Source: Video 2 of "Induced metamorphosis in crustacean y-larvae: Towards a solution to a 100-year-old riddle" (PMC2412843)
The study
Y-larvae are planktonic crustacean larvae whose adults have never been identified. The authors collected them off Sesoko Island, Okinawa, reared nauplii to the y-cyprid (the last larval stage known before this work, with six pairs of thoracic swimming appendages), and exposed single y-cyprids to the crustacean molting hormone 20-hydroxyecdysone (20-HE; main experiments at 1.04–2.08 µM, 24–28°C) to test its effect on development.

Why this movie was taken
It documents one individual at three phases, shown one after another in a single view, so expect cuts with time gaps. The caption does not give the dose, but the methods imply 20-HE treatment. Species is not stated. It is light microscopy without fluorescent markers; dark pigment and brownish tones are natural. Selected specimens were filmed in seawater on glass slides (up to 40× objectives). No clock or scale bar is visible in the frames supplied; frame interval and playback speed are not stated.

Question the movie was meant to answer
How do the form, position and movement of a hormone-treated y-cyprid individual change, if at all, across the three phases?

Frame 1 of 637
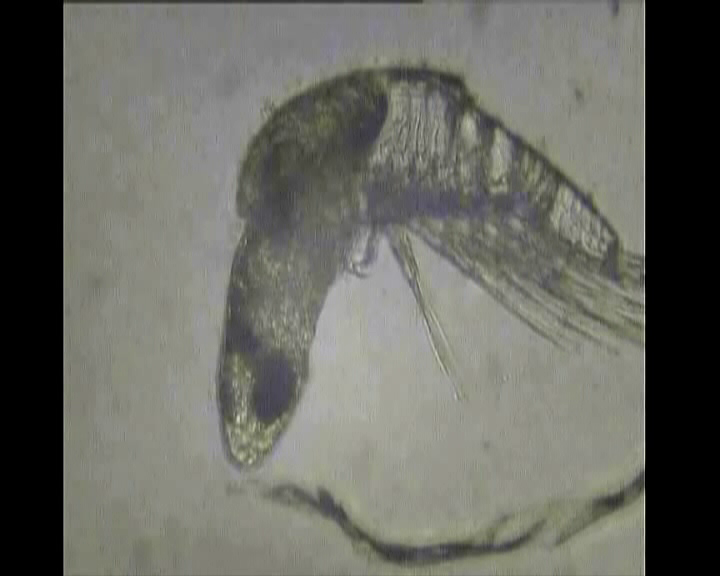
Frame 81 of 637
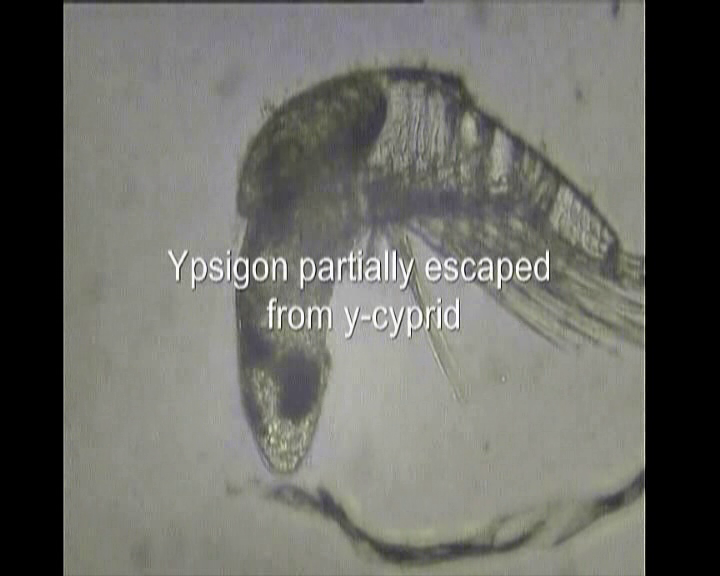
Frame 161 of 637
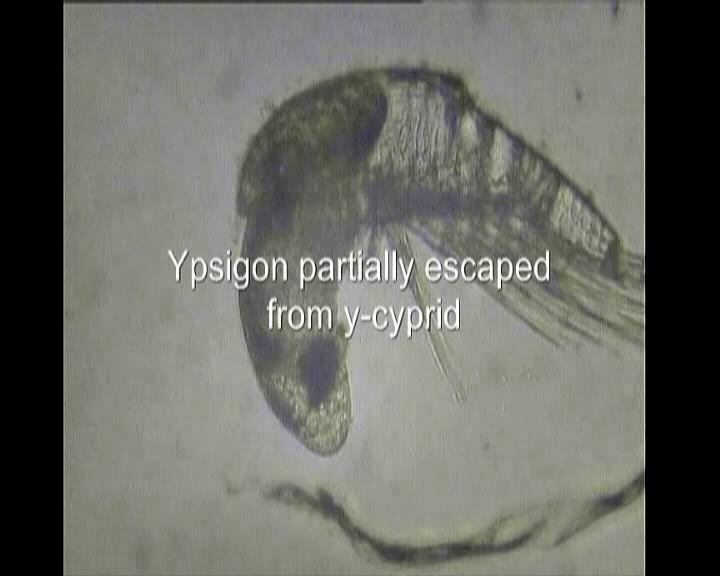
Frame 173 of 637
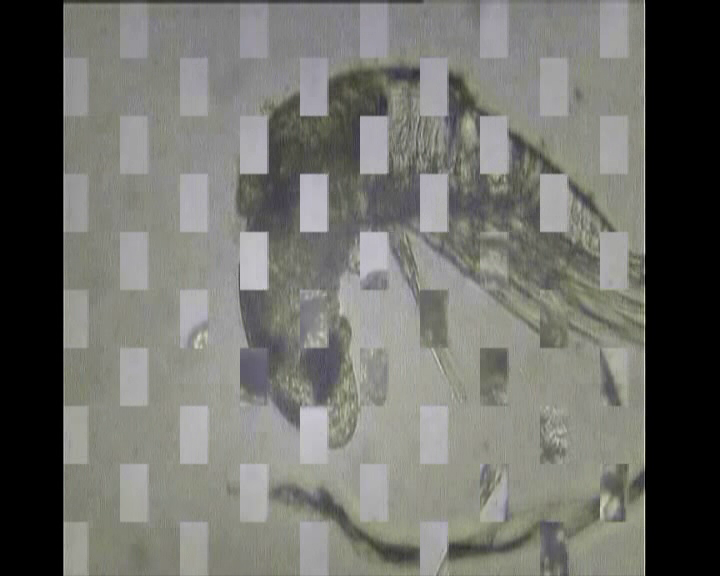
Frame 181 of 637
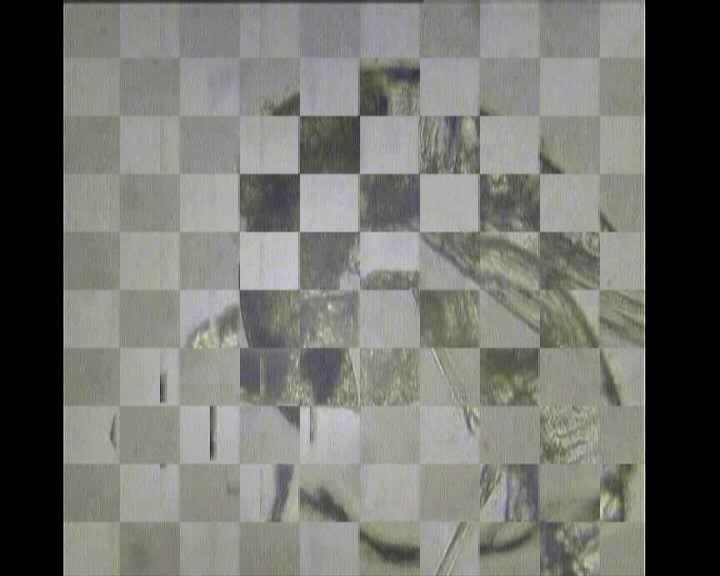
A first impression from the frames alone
The thorax is already empty, behind a smooth rounded tissue margin, while the head shield is still full. Seen: dark tissue in the shield ends in a sharp convex margin, and the thorax behind it is clear with wavy cuticle lines. The margin does not move during the clip. Inference: the swimming trunk was vacated or broken down before the body left through the front, so the new animal had already closed off a rounded rear inside the old head. This raises the question of where the thoracic muscle went. It may have been dissolved, compacted into the granular body, or withdrawn from the limbs.

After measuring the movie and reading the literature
Empty trunk is the departing animal's wake
The clear trunk of the larval shell is most likely space the slug-like new animal has already left: in this one animal about half to two thirds of the body is outside, and the smooth dark edge matches what the original paper labels as its tail end.

When a hormone-treated y-cyprid transforms, a limbless slug, the ypsigon, crawls out of the front of the old larval shell. In the first phase of this movie the front of one such animal hangs free while dark tissue still fills much of the head shield. Behind a smooth rounded edge the shell is clear. The first reader took this to mean that the trunk emptied before the body left.

The edge is real. It stays put within 0.4 pixel SD for the whole clip, although the protruding front bends by tens of pixels. The upper thorax behind it passes as much light as the same animal's empty shield later on, 0.91 against 0.87-0.88 of background. The lower band does not: at 0.62 it is nearly as dark as tissue. It resembles limb-base cuticle in a spent shell, but leftover tissue there cannot be excluded. The clear area also appears to begin under the back of the head shield.

The proposed order of events is only partly right, and the deciding test, continuous filming from before escape, is not available. By this frame roughly 58% of the animal (49-67% under landmark jitter) is already outside. In 2 of 2 published stills at the start of escape, from other individuals and perhaps other species, the tail still lies deep in the thorax, at 0.71-0.77 of shell length against 0.46 here. The simplest account is that the edge is the tail of a finished animal, and that much of the clear thorax is space it has just left. What empties beforehand in those stills is the abdomen, the limbs and the hindmost thorax. Sliding is inferred: the margin does not move in this clip. Inside and outside lengths sum to about the free length, but that would also fit earlier compaction.

The source paper already covers this. It reports that cyprid tissues retract forward into a compact body. Figures 3 and 4 label the edge as the posterior end of the ypsigon, and this video's caption says the posterior body is still in the shell. The muscle question has an answer in outline: Figure 3's legend includes all tissues in the ypsigon, and Figure 2A shows degenerating muscles inside one free animal.

None of the four other movies shows the half-emerged state; the intact swimmer has tissue, with pale gaps, through its trunk. Barnacles, too, detach the epidermis and lose larval muscles at metamorphosis. No stage-by-stage account of thoracic muscle loss turned up, and this movie cannot supply one. The observation is sound, ordinary for a molt, and already in the paper.

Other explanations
1. The whole thorax was emptied before any exit (first reader's version). For: the paper reports anterior retraction before exit; this individual was not filmed earlier; the length sum permits it. Against: in 2 of 2 early-exit stills the tail is still inside the thorax, and here the front is already out. About 8-10%.
2. Thoracic tissue dissolved in place. For: muscles degenerate, and the ventral band is dark. Against: degenerating muscles lie inside the one free ypsigon sectioned (Fig. 2A), and Fig. 3's legend says all y-cyprid tissues are included in it. About 2% as main cause.
3. Focus or optical artefact. Against: SD under 0.4 px, about 40 grey levels of contrast, matching stills. Under 1%.

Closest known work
Nearest: PMC2412843, the source (opened): same process and, in video 2, the same animal; it names the margin, reports the retraction and locates degenerating muscle. Left over: only the rough numbers for tail position and fraction emerged; it does not follow thoracic muscle through time, and neither does this movie.
PMC2678073 (opened, passages): restates the y-cyprid to ypsigon molt leaving empty cuticle, and compares it with the rhizocephalan vermigon; no tail-margin detail in the passages read.
PMC9671813 (opened, passages): marks the ypsigon exit opening at the front of a y-cyprid exuvium; external morphology, no retraction series in the passages read.
PMC3364257 (opened, passages): in the barnacle Balanus amphitrite the epidermis separates, cypris muscles degenerate and carapace and thorax cuticle are shed; the juvenile keeps thoracic limbs.

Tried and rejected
Creep of the margin in frames 1-163: none beyond 0.4 px SD, while the bending front registers about 48 px; so the clip itself does not show sliding. Half-emerged state in all four other movies: absent. Focus or contrast artefact: rejected. Transmission test: dorsal clear region equals empty shell, but the ventral band does not, so 'entirely empty' was dropped. The length sum was first used as support for sliding; it is now treated as compatible with either order. Six literature searches gave no later study of thoracic muscle fate in this molt; coverage is limited to titles and abstracts of open papers.

